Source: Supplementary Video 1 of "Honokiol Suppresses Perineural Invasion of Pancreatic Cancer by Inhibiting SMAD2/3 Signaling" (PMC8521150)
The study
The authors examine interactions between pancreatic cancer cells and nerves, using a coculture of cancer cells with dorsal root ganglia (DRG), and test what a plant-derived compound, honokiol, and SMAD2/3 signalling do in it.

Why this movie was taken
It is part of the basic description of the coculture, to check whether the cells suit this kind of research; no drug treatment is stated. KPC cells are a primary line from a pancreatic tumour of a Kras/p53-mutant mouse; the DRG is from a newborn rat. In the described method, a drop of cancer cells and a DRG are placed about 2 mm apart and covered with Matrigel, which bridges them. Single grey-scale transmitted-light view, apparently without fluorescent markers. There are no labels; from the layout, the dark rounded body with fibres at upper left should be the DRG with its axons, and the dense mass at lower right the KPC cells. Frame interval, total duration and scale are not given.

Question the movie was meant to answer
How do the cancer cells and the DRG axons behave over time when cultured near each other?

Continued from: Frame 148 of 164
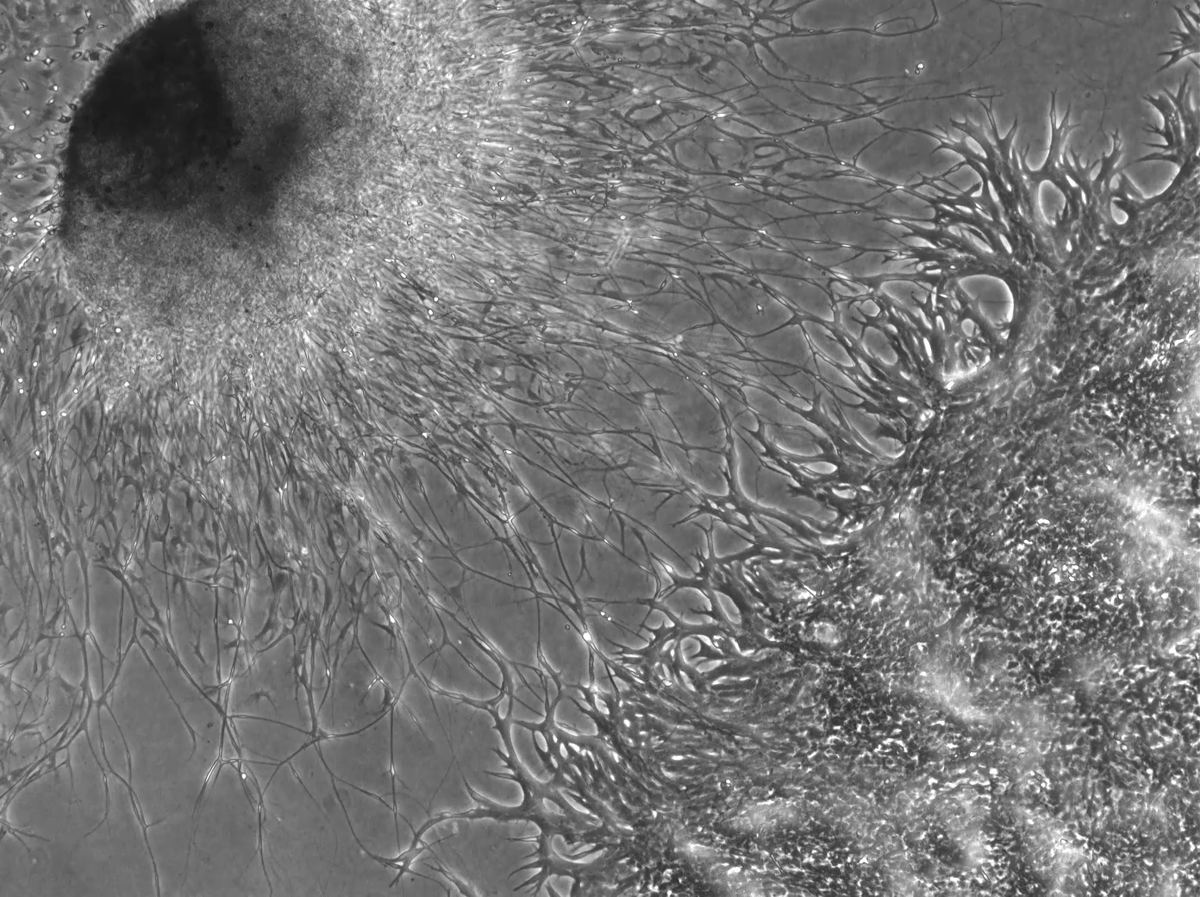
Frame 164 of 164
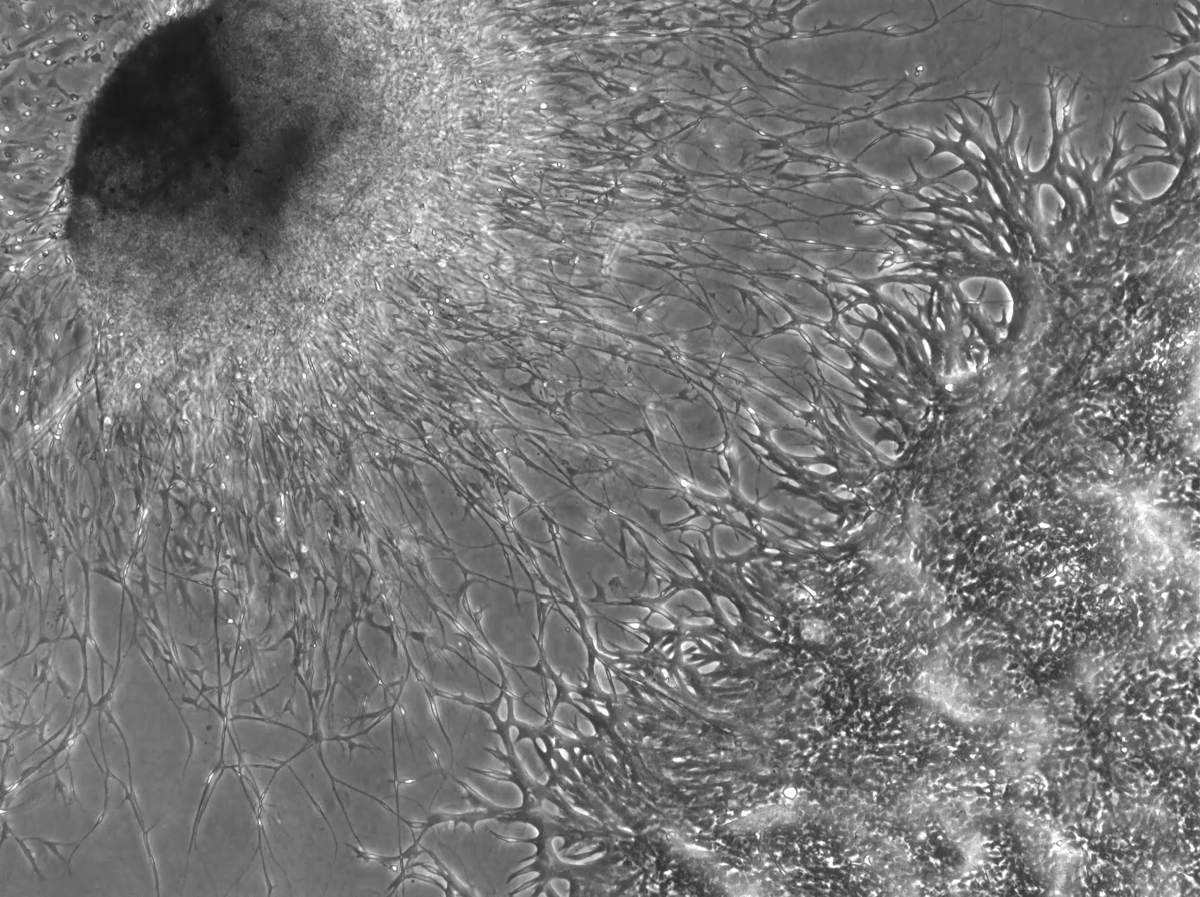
The ganglion and tumour are consolidating their shared network more than opening new ground. Between the ganglion and the lower KPC border, strands have thickened and frame smooth, rounded openings, as expected when adherent cells pull on a connected mesh. The outward arm of the lowest cluster has straightened between its anchored ends, which also suggests tension. Spindle cells, probably Schwann cells or fibroblasts, keep filling spaces among the fibres, and the mid-border strand is now hard to pick out from its neighbours.

In the lowest cluster, both arms stay attached while their bases broaden and new side tips form. The upper cluster lengthens its tips slightly among only a few fine axons, and at the far upper border a new axon bundle has arrived at another cluster. The largest chamber of the deep bay remains open. The ganglion body has moved tumour-ward by roughly two-fifths of its width since the start, with dense tissue ahead and a sharp, sparsely populated rear.

Overall, axons reached the tumour first, then cancer cells advanced as cohesive, branching strands, led by cells that could divide at the tip, and joined the ganglion's outgrowth at several points. That fits contact guidance, but without markers or a nerve-free control, the movie cannot prove nerve-directed attraction or invasion along or inside nerves.

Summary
The ganglion and KPC tumour cells grew toward each other through Matrigel and joined into one network. No clock is shown, so times are frame numbers. At frame 1, thin axons already crossed the gap, at least one apparently touching the tumour. Behind them, spindle cells, probably Schwann cells or fibroblasts, filled the spaces between fibres throughout. By frame 43, KPC border cells had lengthened into branching, multicellular points, several meeting axons. From frames 43 to 106, neighbouring points joined around islands of bare matrix, a mid-border spike turned onto an incoming axon, and the lowest cluster extended two arms whose leaders divided at the tip (frames 63 to 70). The ground gained by the tumour per equal interval roughly tripled up to frame 106. By frame 127, some strands appeared continuous between tumour and ganglion outgrowth. By frame 164, much of the gap was a mesh around rounded openings, as expected if adherent cells pull on connected strands. KPC cells mostly advanced as attached groups, probably held by cell-cell adhesion. The ganglion body moved steadily toward the tumour, by roughly two-fifths of its width, while landmarks in the tumour and debris in the gap held their place.

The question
The movie answers this partly. The behaviour is clear: axons extend first (frame 1), KPC cells send out cohesive, branching protrusions (frames 43 and 85), and both sides connect (frames 127 and 164). Contact guidance is best supported at the mid-border, where a tumour spike turned onto an axon (frames 50 to 64) and a second axon thickened from the tumour end outward (frames 97 to 127); cell identity within the strands is still uncertain. Contact is not decisive: the lowest cluster's arms pushed off at an angle to the axon touching them, the outward arm later grew across an axon it met, and upper tips extend where few axons are visible. Without nerve-free and tumour-free controls or markers, the movie cannot establish mutual attraction. It also does not show cancer cells invading inside a nerve.

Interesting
First, the ganglion moves as a mass and becomes lopsided: sparse cells appear behind it by frame 64, and by frame 106 it has a sharp rear edge with a broad dense zone ahead. Uneven traction or loss of rear attachment could explain it. I'm confident of the movement, not its cause; laser-cutting strands or inhibiting myosin, with a ganglion-only control, would test this.

Second, the deep bay closes from within. Its back edge barely moves, but one protrusion from that edge, reached by an axon by about frame 72, branches, joins the lower flank at about frame 100 and the upper flank by about frame 127, leaving an open chamber at frame 164. Edge tension or weak matrix adhesion could restrain the rest. I'm confident of the pattern, unsure of the mechanism; actin imaging, edge ablation and traction measurements would help.

Third, spindle cells fill the gap before many strands join, and one is seen leaving an axon and touching a KPC point (frames 97 to 118), so they, rather than axons alone, may provide the bridge. In cervical cancer cocultures, Schwann cells arrive before the cancer cells move (PMC7000531). I'm moderately sure of the order here, but not their identity. Labelling KPC cells, axons and Schwann cells separately, then depleting Schwann cells, would test their role.

